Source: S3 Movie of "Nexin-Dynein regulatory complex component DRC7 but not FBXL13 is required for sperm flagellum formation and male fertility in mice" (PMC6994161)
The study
The N-DRC links neighbouring doublet microtubules in the axoneme of cilia and flagella. The authors made Fbxl13 and Drc7 knockout mice and examined fertility, sperm, and cilia in other tissues.

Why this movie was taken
Drc7 expression was also detected outside the testis, including the brain, so the authors looked at ependymal (brain) cilia. This is the wild-type movie; its counterpart, S4 Movie, shows Drc7 knockout cilia. It is a single grey-scale panel, filmed by differential interference contrast with a 60x objective and a high-speed camera. The methods mention no fluorescent marker or stain for this recording, so grey levels show optical contrast only. Recording was at 200 frames per second; the file has 100 frames, but no clock is printed and it is not stated whether every recorded frame was kept. The white bar at lower right is 10 µm.

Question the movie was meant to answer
Do ependymal cilia of a wild-type mouse move, and if so how, as a reference for the Drc7 knockout?

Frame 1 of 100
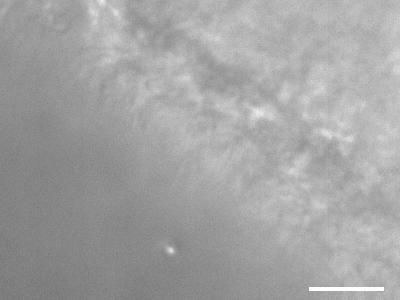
The tissue is ependyma, the epithelium lining the brain ventricles, seen edge-on against open fluid. Each multiciliated ependymal cell normally carries a tuft of motile cilia, typically around 10 µm long. Inside each cilium, nine doublet microtubules surround a central pair. Dynein arms use ATP to slide neighbouring doublets, and the N-DRC, which links those doublets, helps turn sliding into bending and regulates the dyneins. In the living brain, a fast effective stroke and a bent recovery stroke, coordinated across many cells, push cerebrospinal fluid along the wall. DRC7 is one N-DRC component, so this wild-type recording sets the normal beat against which cilia lacking it can be judged.

In this frame, the mottled cell layer gives way to a softer fringe of fine, slanting streaks several micrometres deep, which fades into the fluid. These are probably ciliary shafts, overlapping too densely and too faintly in DIC for single cilia to be followed from base to tip. A small refractile body, about 1 µm across, lies in the fluid beyond the fringe; it is probably debris and could report flow if it is free. One frame cannot show whether the cilia are beating; that needs the streaks to change position while the cell layer beneath stays put.

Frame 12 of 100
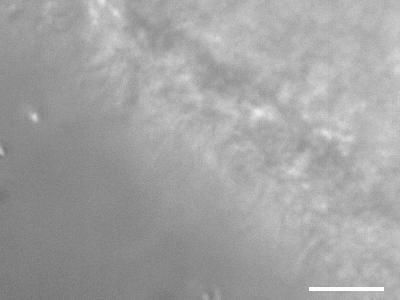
The ependymal cilia are beating: the streaks in the fringe change angle and pattern from frame to frame, and next to the upper part of the wall they now fan out into the fluid, while the bright landmarks in the cell layer stay put. That rules out drift of the whole tissue and fits dynein-driven bending of the shafts. Overlap prevents following one cilium, but the shafts along the upper wall move as a group: they swing back upstream until about frame 6, then sweep downstream, with the fluid. These are probably a recovery and an effective stroke.

The fluid moves too. The first refractile body has travelled about 8 µm roughly parallel to the wall, losing focus as it went, and is now leaving the field. The one now near the fringe is a second body that entered later and follows the same heading at similar speed. If every frame was kept, that is roughly 150 µm/s, far too directed for Brownian motion. The cilia are probably driving this flow, although bath currents could contribute.

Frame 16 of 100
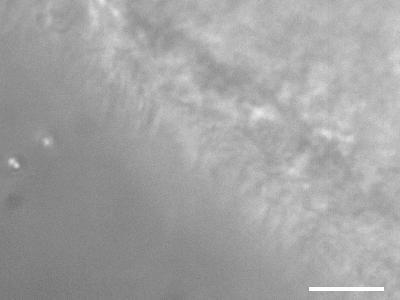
The cilia next to the upper wall have moved on to another phase of the beat: the tuft that was splayed into the fluid in frame 12 loses that fan within a frame or two, and by frame 16 steeper, more nearly parallel shafts stand out a little farther along the wall. The tips seem to have swung the way the fluid is moving, as in an effective stroke, but overlap prevents following one cilium, and cilia coming into phase at neighbouring sites would look similar.

Flow appears to weaken away from the cilia, which supports ciliary pumping over a bath current. Assuming every frame was kept, the body nearer the fringe slows from about 200 to 140 µm/s while its path turns more parallel to the wall, whereas a paired body entering farther out holds near 120 µm/s. The slowing could reflect pulsed pushing by the stroke, or simply movement into slower fluid or another depth.

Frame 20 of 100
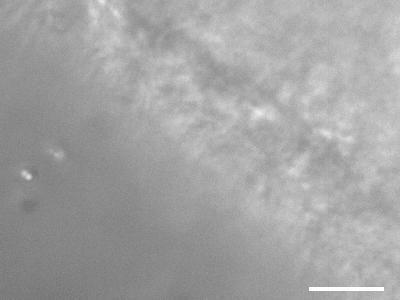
The cilia along the upper wall finish their effective stroke and turn back. Their shafts sweep downstream until about frame 17, when they stand out longest and most nearly parallel; from frame 18 the streaks move upstream and the fringe becomes shallower and mottled. The shafts have probably begun to bend toward the epithelium in recovery, although bending out of the focal plane would also hide them. Farther downstream, shafts also change from downstream to upstream motion between about frames 13 and 17. These two stretches, more than 20 µm apart, are therefore nearly in phase here, but one shared reversal cannot show whether a metachronal wave travels between them.

The fluid keeps moving at a fairly steady pace as the shafts change phase. If every frame was kept, both refractile bodies and a defocused one farther out move at about 100 to 130 µm/s. My earlier inference that flow weakens away from the cilia is therefore not supported here, and a bath current remains possible.

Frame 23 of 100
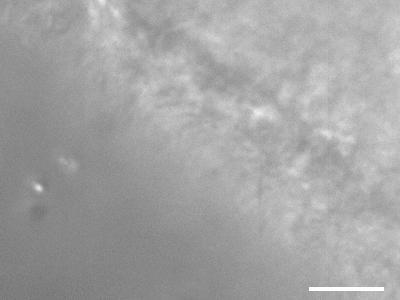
The cilia next to the upper wall are in their return sweep. Faint shafts reach out into the fluid again by frames 22 and 23, resembling the splay of frame 12, but as a group they now move upstream, whereas at frame 12 they moved downstream. The likeness therefore does not complete a cycle, and a full beat must take longer than the ten or so frames between them. Farther along the wall, a thin dark line crosses the fringe by frame 23, probably a shaft or aligned bundle, among cilia that are also sweeping back.

The fluid speeds up meanwhile. If every frame was kept, the refractile body nearer the cilia accelerates from about 105 to 200 µm/s and the other from about 130 to 160, while the defocused one farther out stays near 100. My previous description of steady flow therefore does not hold over this longer stretch. The upper cilia are moving the wrong way to supply this push, so cilia elsewhere along the wall probably do, although changes in depth could contribute.

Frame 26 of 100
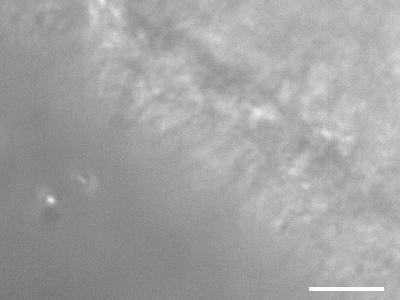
The cilia along the upper wall continue their return sweep. The faint shafts of frame 23 resolve by frames 25 and 26 into clearer, slanting, nearly parallel streaks, but these still drift upstream, so they are not a new effective stroke. Shafts well downstream also arch and move upstream, whereas those about midway between the two stretches sweep downstream. Neighbouring stretches of ependyma are therefore in roughly opposite phases, although no wave can be traced between them. The dark line downstream fades within a frame or two, as a shaft sweeping through focus would.

The fluid moves fastest near the cilia: if every frame was kept, the paired body, now nearer the fringe, travels at about 220 µm/s, the bright one at about 160, and the defocused one farther out at about 120. That revives the gradient I withdrew at frame 20 and favours ciliary pumping over a uniform bath current, although the bodies lie at different depths. The midway cilia in their effective stroke are a likely source of this push.

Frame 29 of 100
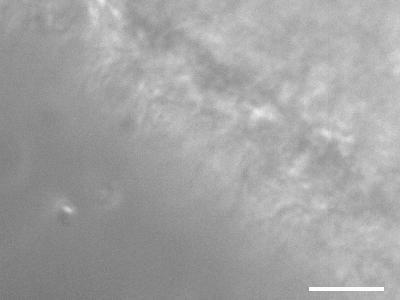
The cilia along the upper wall stay in their return sweep. Their slanting shafts move upstream and lose definition by frames 27 and 28, and by frame 29 the fringe there is mostly low and mottled, with only faint streaks, as expected if the shafts lie close to the epithelium late in recovery. Downstream, strongly arched shafts and a thin dark line also sweep upstream, the bent shape expected of a recovery stroke. Cilia midway between keep sweeping downstream, so the phases still differ along the wall.

The fluid does not slow although two stretches of cilia are moving against it. If every frame was kept, the body nearer the fringe travels at about 240 µm/s and the bright one at about 170, which supports the gradient. Cilia beating out of phase elsewhere, such as the midway group, could be sustaining the flow.

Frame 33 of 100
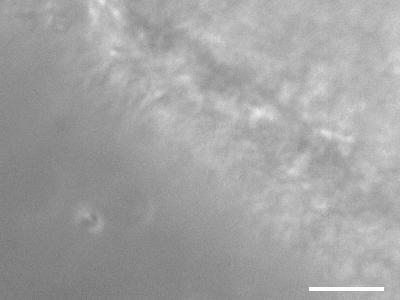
The cilia along the upper wall end their return sweep and start another effective stroke. From the low, mottled state at frame 29, slanting shafts re-emerge by frame 31, and by frame 33 they splay into the fluid beside a bundle of clearer, nearly parallel shafts and begin to move downstream. The previous effective stroke began near frame 7, so this full cycle took about 26 frames, near 8 Hz if every frame was kept. Farther downstream, the dark line and arched streaks fade as the shafts there also turn from upstream to downstream motion, so these two stretches are again close in phase.

The fluid continues in the same direction, with the bright body still near 170 µm/s. It and its partner blur into rings, so they are probably also moving in depth, and the partner's speed is no longer reliable. A dim, defocused body closer to the cilia moves at only about 120 µm/s, so distance from the wall alone does not explain speed, and the gradient I described needs that caution.

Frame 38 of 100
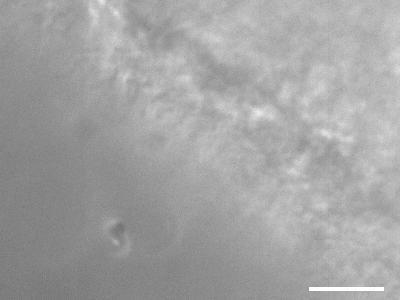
The upper ependymal cilia sweep through their effective stroke. The splayed tuft of frame 33 swings downstream; its shafts lose definition over frames 34 and 35, stand out as short, steep streaks around frames 36 and 37 while still moving with the flow, and by frame 38, near the end of the stroke, the fringe is low and mottled. Neighbouring cilia crossing the focal plane could account for part of the changing outline. Shafts farther downstream move the same way, most clearly near frame 36, so the two stretches beat nearly together here.

The stream stays steady in the open fluid, where the refractile body keeps its heading at about 160 µm/s if every frame was kept. A dim body closer to the cilia travels at about 130, while another right at the tips slows from about 120 to 80 or 90. Even during this shared effective stroke, flow at the tips is therefore not the fastest, perhaps because cilia at intermediate sites are in another phase, although the bodies may differ in depth.

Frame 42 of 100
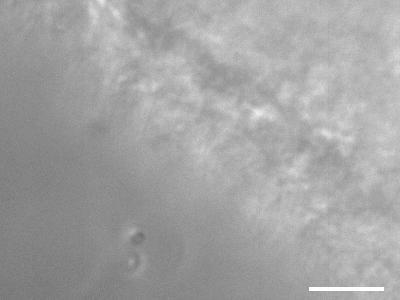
The cilia along the upper wall complete their effective stroke near frame 40 and turn back. The curved set of shafts that reaches into the fluid at frame 41 moves upstream, so it is probably the bend of early recovery. This effective stroke lasted about seven frames, roughly half as long as the preceding return sweep of some 15 frames, which fits an asymmetric beat. Downstream, a comb of parallel shafts is clearest around frames 39 and 40 and is still sweeping downstream at frame 42, so cilia there reverse a little later. That is a phase lag, though no wave can be traced.

The fluid keeps its direction. If every frame was kept, the refractile body moves at about 140 µm/s and edges toward the wall while its partner separates from it, probably on another streamline or at another depth. A dim body near the fringe manages only about 85 µm/s and another right at the tips about 40, so speed does not simply rise toward the cilia.

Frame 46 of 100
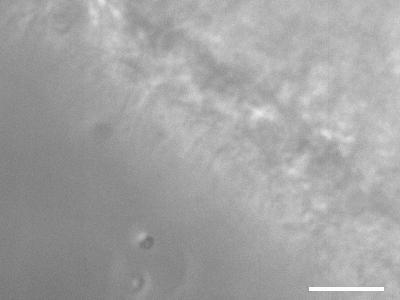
The upper ependymal cilia are in recovery. Hooked shafts sharpen at frame 43, a fan of long, nearly parallel shafts stands out at frame 44, and by frames 45 and 46 it breaks up; all of these shafts move upstream, unlike the fan of frame 12, which moved with the flow. Downstream, cilia turn back near frame 43, and a curved shaft or bundle stands out at frame 45, so both stretches are now returning.

The flow becomes less uniform. If every frame was kept, the refractile body slows to about 70 µm/s and the dim one near the fringe to about 30, while the partner holds near 140 and veers away from the wall. The dim body right at the tips stops and, from about frame 44, is carried back upstream at roughly 100 µm/s. Backward drag by recovering cilia would explain this local slowing and reversal better than a uniform bath current, although a slow eddy or differing depths could contribute.

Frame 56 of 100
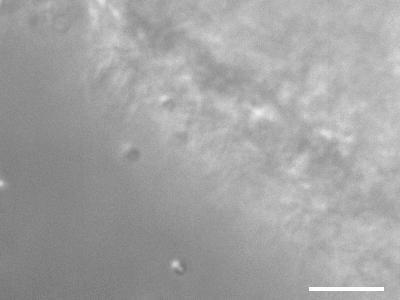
The upper ependymal cilia finish their recovery and begin another effective stroke. The shafts move upstream until about frame 52, with the fringe low and mottled by frame 51; from about frame 53 curved shafts reach into the fluid and move downstream, still hooked at frame 56. Effective strokes have now begun near frames 7, 33 and 53, so cycles of about 20 to 26 frames, or 8 to 10 Hz, if every frame was kept.

The flow picks up from about frame 51. On that timing, the refractile body rises from about 70 to 150 µm/s, the dim one near the fringe from about 30 to 150, and the body at the tips, which ran backward until about frame 48, turns and is carried downstream into the shafts at about 100. Several bodies accelerating together suggest a pulse in the stream and make the standing eddy I considered at frame 46 less likely. The pulse starts slightly before the upper shafts turn, so other cilia must contribute. Another body appears over the fringe and moves downstream at only about 80 µm/s, perhaps slowed among the shafts or lying at another depth.

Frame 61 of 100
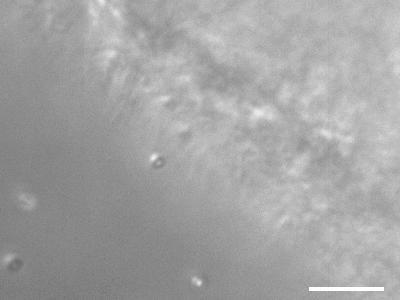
The upper ependymal cilia carry their effective stroke to its end. The hooked shafts of frame 56 sweep downstream, straighten and spread by frame 58, and form a comb of long, nearly parallel shafts at frames 59 and 60, where they turn; by frame 61 they blur and move back upstream. The comb therefore marks the end of an effective stroke, as the parallel shafts did at frame 17. This stroke took only about six frames, against about ten for the one ending at frame 17, so the beat varies from cycle to cycle, or different cilia are in focus each time.

The stream continues past the cilia, at roughly 110 to 170 µm/s in open fluid if every frame was kept. The body nearest the fringe slows from about 170 to 110 µm/s and turns slightly toward the tips as the comb breaks up, suggesting local ciliary influence, although it also changes focus. Two spots among the shafts hardly move. One of them drifted in from the fluid, so it is probably held there rather than part of the tissue.

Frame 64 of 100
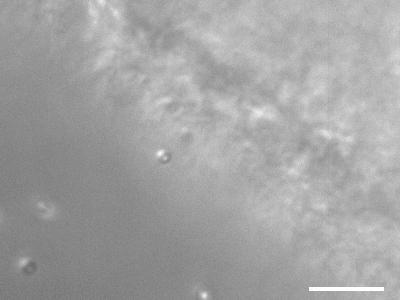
The upper ependymal cilia are in recovery: the long comb seen at frames 59 and 60 is gone, the remaining streaks move upstream, and by frames 63 and 64 they are short, slanting and close to the epithelium. Bending out of focus may add to the shortening. Farther downstream, shafts turn from upstream to downstream motion at about frames 60 to 63, so the two stretches are now in opposite phases.

The fluid next to the upper cilia slows while the outer stream does not. If every frame was kept, the body nearest the fringe drops to about 60 to 90 µm/s and turns toward the tips, whereas three bodies farther out continue at roughly 110 to 170 µm/s. Tip-level slowing also accompanied the return sweep around frame 44, so the recurrence favours weak or backward ciliary drag during recovery over a change in bath flow. One of the outer bodies veers away from the wall, so streamlines are not simply parallel, and depth may differ. The two spots among the shafts still barely move.

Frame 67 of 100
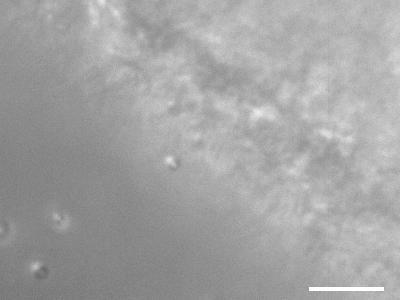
The cilia along the upper wall reach the end of recovery. Their short, slanting streaks keep moving upstream and rearrange at frame 65, and an arched, hooked bundle stands out at frame 66 before blurring at frame 67. Hooked shafts also preceded the comb of frame 59, so this may be the bend from which the effective stroke starts, although neighbouring cilia crossing focus could look similar. Farther downstream, shafts already sweep downstream, a few frames ahead.

The fluid beside the tips stays slower than some of the outer stream. If every frame was kept, the body at the fringe holds about 90 µm/s, while two bodies farther out travel at about 115 and 165. The fringe body turns away from the tips to run along the wall again, so its earlier inward deflection was brief.

Of the two spots among the shafts, the one that had drifted in from the fluid moves downstream again at roughly 110 µm/s between frames 64 and 66, while the deeper one only creeps forward.

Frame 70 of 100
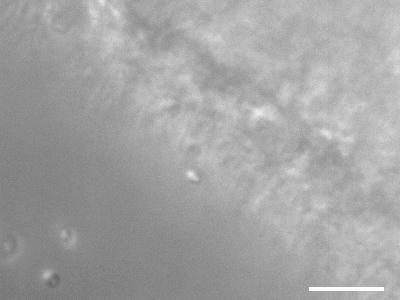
The upper ependymal cilia go from the hooked bend of frame 66 into another effective stroke, which supports my reading of the hook as preparatory. Faint shafts reach past the fringe at frame 68, then form a long, nearly parallel comb at frames 69 and 70 that moves downstream. The stroke starts about 15 frames after the previous one, near 13 Hz if every frame was kept, against 20 and 26 frames for the cycles before, so the interval is variable. Slanting shafts clear downstream by frame 70 and sweep the same way, but no wave can be traced.

Fluid beside the tips speeds up while both stretches sweep forward. On that timing, the fringe body jumps from about 90 to 200–240 µm/s, while three outer bodies travel at roughly 120 to 175. This strong local change favours a ciliary push, although a shift in depth could contribute. The spot that had moved downstream among the shafts now edges outward toward the tips, while the deeper one stays nearly still.

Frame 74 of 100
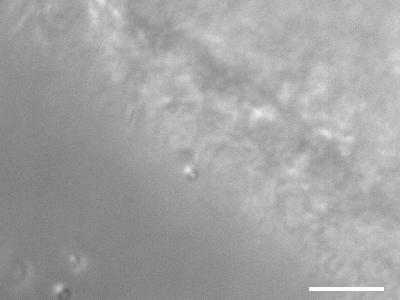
The cilia next to the fringe body are probably in recovery, dragging the fluid at their tips backward. If every frame was kept, the body's forward motion falls to about 120 µm/s by frame 71, stalls, and reverses by frames 73 and 74 to about 100–120 µm/s upstream along the wall. Three bodies farther out keep moving downstream at roughly 120 to 180 µm/s, so the bath has not reversed. This is the clearest sign yet of the backward drag I suggested at frames 46 and 64, though a small local vortex or direct contact with a shaft could also move the body this way.

The upper cilia are unlikely to be the cause: their comb of frame 70 breaks up, but the shafts still move downstream. Just downstream of the body, curved shafts arch in the fringe, and shafts farther along turn back upstream at about frame 74, as in recovery. The spot among the shafts moves outward at about 60 µm/s, so fluid there also follows a local path, unlike the outer stream.

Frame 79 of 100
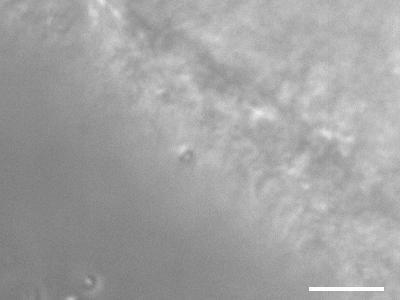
The fluid at the ciliary tips stays reversed, then loses speed, while the outer stream carries on. If every frame was kept, the fringe body moves back upstream and in toward the epithelium at about 130 µm/s until frame 77, then slows to about 55 by frame 79. Two bodies farther out continue downstream at roughly 120 to 140. A reversal lasting some 30 ms is long for a brief knock from one shaft and fits backward drag by a group of recovering cilia, though a local vortex remains possible. One spot among the shafts meets the body in projection near frame 77, so contact or overlap could affect its track; the deeper one drifts upstream at about 60 µm/s.

Shafts downstream of the body sweep upstream throughout, arching at frames 78 and 79, which supports the idea of recovery drag. The upper cilia instead keep sweeping downstream until about frame 79, when their fringe is low and mottled. That effective stroke lasted about 11 frames and opposed the movement farther along, so phase clearly differs along the wall.

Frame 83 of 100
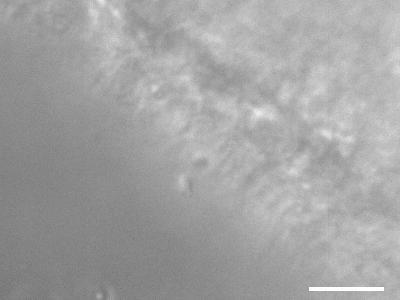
The fluid at the fringe switches back to forward motion. The two bodies overlapping at the tips barely move until frame 80, then separate, so they were not stuck together. If every frame was kept, one is carried downstream along the shafts at about 130 µm/s, while the other is thrown outward and downstream at about 250 to 300. A body far from the wall holds near 110 µm/s throughout, so the restart is local. Such different motion within a few micrometres fits strong shear at the tips, though depth or shaft contact could contribute.

The cilia that supply this push are hard to identify. Slanting shafts show in the fringe just downstream of the pair and along the upper wall by frames 82 and 83, but the upper group has turned back upstream since about frame 80, and shafts well downstream are also returning. A small group beside the bodies has probably begun an effective stroke out of phase with both. The previous surge at the tips began near frame 68, only about 13 frames earlier, shorter than most shaft cycles here, so the tips may be pushed by more than one group.

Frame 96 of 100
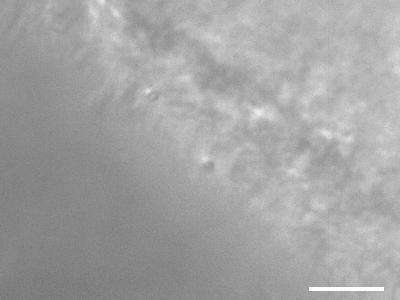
The fluid at the ciliary tips goes through another backward and forward swing. If every frame was kept, the body left at the shafts barely advances to frame 85, moves upstream and inward at roughly 100 to 180 µm/s until frame 89, slows and turns at frame 91, then surges downstream at about 150 to 210 µm/s to frame 96. Its previous restart came about 12 frames earlier.

The shafts beat more slowly. Along the upper wall they move upstream until about frame 92, lying low by frame 89, then sweep downstream as slanting shafts by frame 96, some 25 frames after their last effective stroke began. Farther downstream, forward sweeps have begun near frames 32, 62 and 93, or about 6.5 Hz. The tips may therefore sum pushes from groups in different phases.

The deeper body among shafts some 12 µm upstream backs up until frame 90 and then advances, with a smaller swing. Its reversal together with the shafts favours drag by groups of recovering cilia over shaft contact or the local vortex I considered earlier. The swept-out body continues downstream at roughly 250 to 400 µm/s, so net transport persists beyond the tips.

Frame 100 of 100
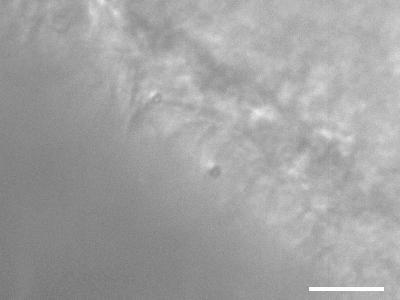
The forward push at the ciliary tips runs down as the movie ends. If every frame was kept, the body at the shafts slows from the surge at frame 96 to about 50 to 100 µm/s through frame 99 and nearly stops by frame 100, while the upstream body creeps forward and also slows. The previous forward swing stalled some 15 frames earlier. No reversal is seen before recording stops.

Beside the upstream body, a long dark shaft or bundle emerges from frame 97 and reaches steeply into the fluid by frames 99 and 100. Shafts along the upper wall and well downstream still sweep forward, so cilia there are in their effective stroke while fluid beside these bodies slows. Local flow therefore probably reflects several out-of-phase cilia.

Overall, wild-type ependymal cilia beat repeatedly and vigorously. Effective strokes along the upper wall began near frames 7, 33, 53, 68 and 93, an average of about 9 Hz with cycles ranging from 8 to 13 Hz; farther downstream the rate is nearer 6.5 Hz. These values assume that every frame was kept.

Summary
Ependymal cells push cerebrospinal fluid along the ventricle wall with motile cilia. In each axoneme, dynein slides neighbouring doublets, and linkers including the N-DRC help turn sliding into bending. Over 100 frames (about 0.5 s if every frame was kept), the wild-type cilia beat throughout while the cell layer stayed still. Along the upper wall, shafts swept downstream in frames 7–17, 33–40, 53–59, 68–79 and from 93, and moved back upstream in between. One cycle took 15 to 26 frames, about 9 Hz on average. Farther downstream, forward sweeps began near frames 32, 62 and 93, about 6.5 Hz.

Small bodies in the open fluid travelled in one general direction along the wall, mostly at 100–200 µm/s. At the tips, flow was unsteady: bodies there ran backward at frames 44–48, surged by frame 70, reversed at frames 73–79, restarted at frames 80–83, reversed again at frames 85–90, surged at frames 92–96 and slowed almost to a stop by frame 100. Cilia are probably driving this alternation, with forward pushes in the effective stroke and backward drag in recovery.

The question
Yes, wild-type ependymal cilia move. The movie answers this clearly: shafts change angle and extension while tissue landmarks stay fixed, and groups of them sweep back and forth along the wall in repeated cycles. How they move is partly answered. Upper-wall shafts usually spent less time moving with the flow than against it, and were often arched or hooked while returning, as expected of effective and recovery strokes; overlap still hides the waveform of single cilia. Sites along the wall differ in phase, but no metachronal wave could be traced. The rates depend on every frame having been kept. They lie near the 11.4 Hz reported for mouse lateral-ventricle ependyma at room temperature [PMC2791093], although another room-temperature study found about 22 Hz [PMC9178357]. This is a usable reference for motility, but one wild-type recording cannot show what DRC7 loss does.

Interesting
1. Fluid at the tips reverses while outer fluid keeps moving (frames 73–79; the tips reverse again at frames 85–90). Recovery strokes may drag fluid back without cancelling net transport. In the downstream stretches, shaft movement is biased more toward downstream near the tips than deeper in the fringe, as if cilia reach out going forward and bend low going back. I am moderately confident; shaft contact or a local vortex remains possible. Dense tracer beads, tracked in depth alongside sparsely labelled cilia, would test it.

2. Cycles are unevenly spaced: 26, 20, 15 and 25 frames along the upper wall, about 30 downstream, while flow at the tips restarted after only 12 or 13. The beat may vary between cycles and sites, different cilia may enter focus, and the tips may feel several groups in turn. Confidence in the variation is moderate and in its cause low. Longer, time-stamped recordings of single labelled cilia, in wild type and knockout, would distinguish these.

3. Stretches of wall 10 to 30 µm apart move together at some times (frames 33–40) and oppositely at others (frames 22–30, 75–79), and the outer stream hardly notices. Staggered beating may smooth flow. I am fairly sure of the phase differences and unsure of their function. Phase maps in surface view, combined with flow measurements, could test this and reveal any metachronal wave.

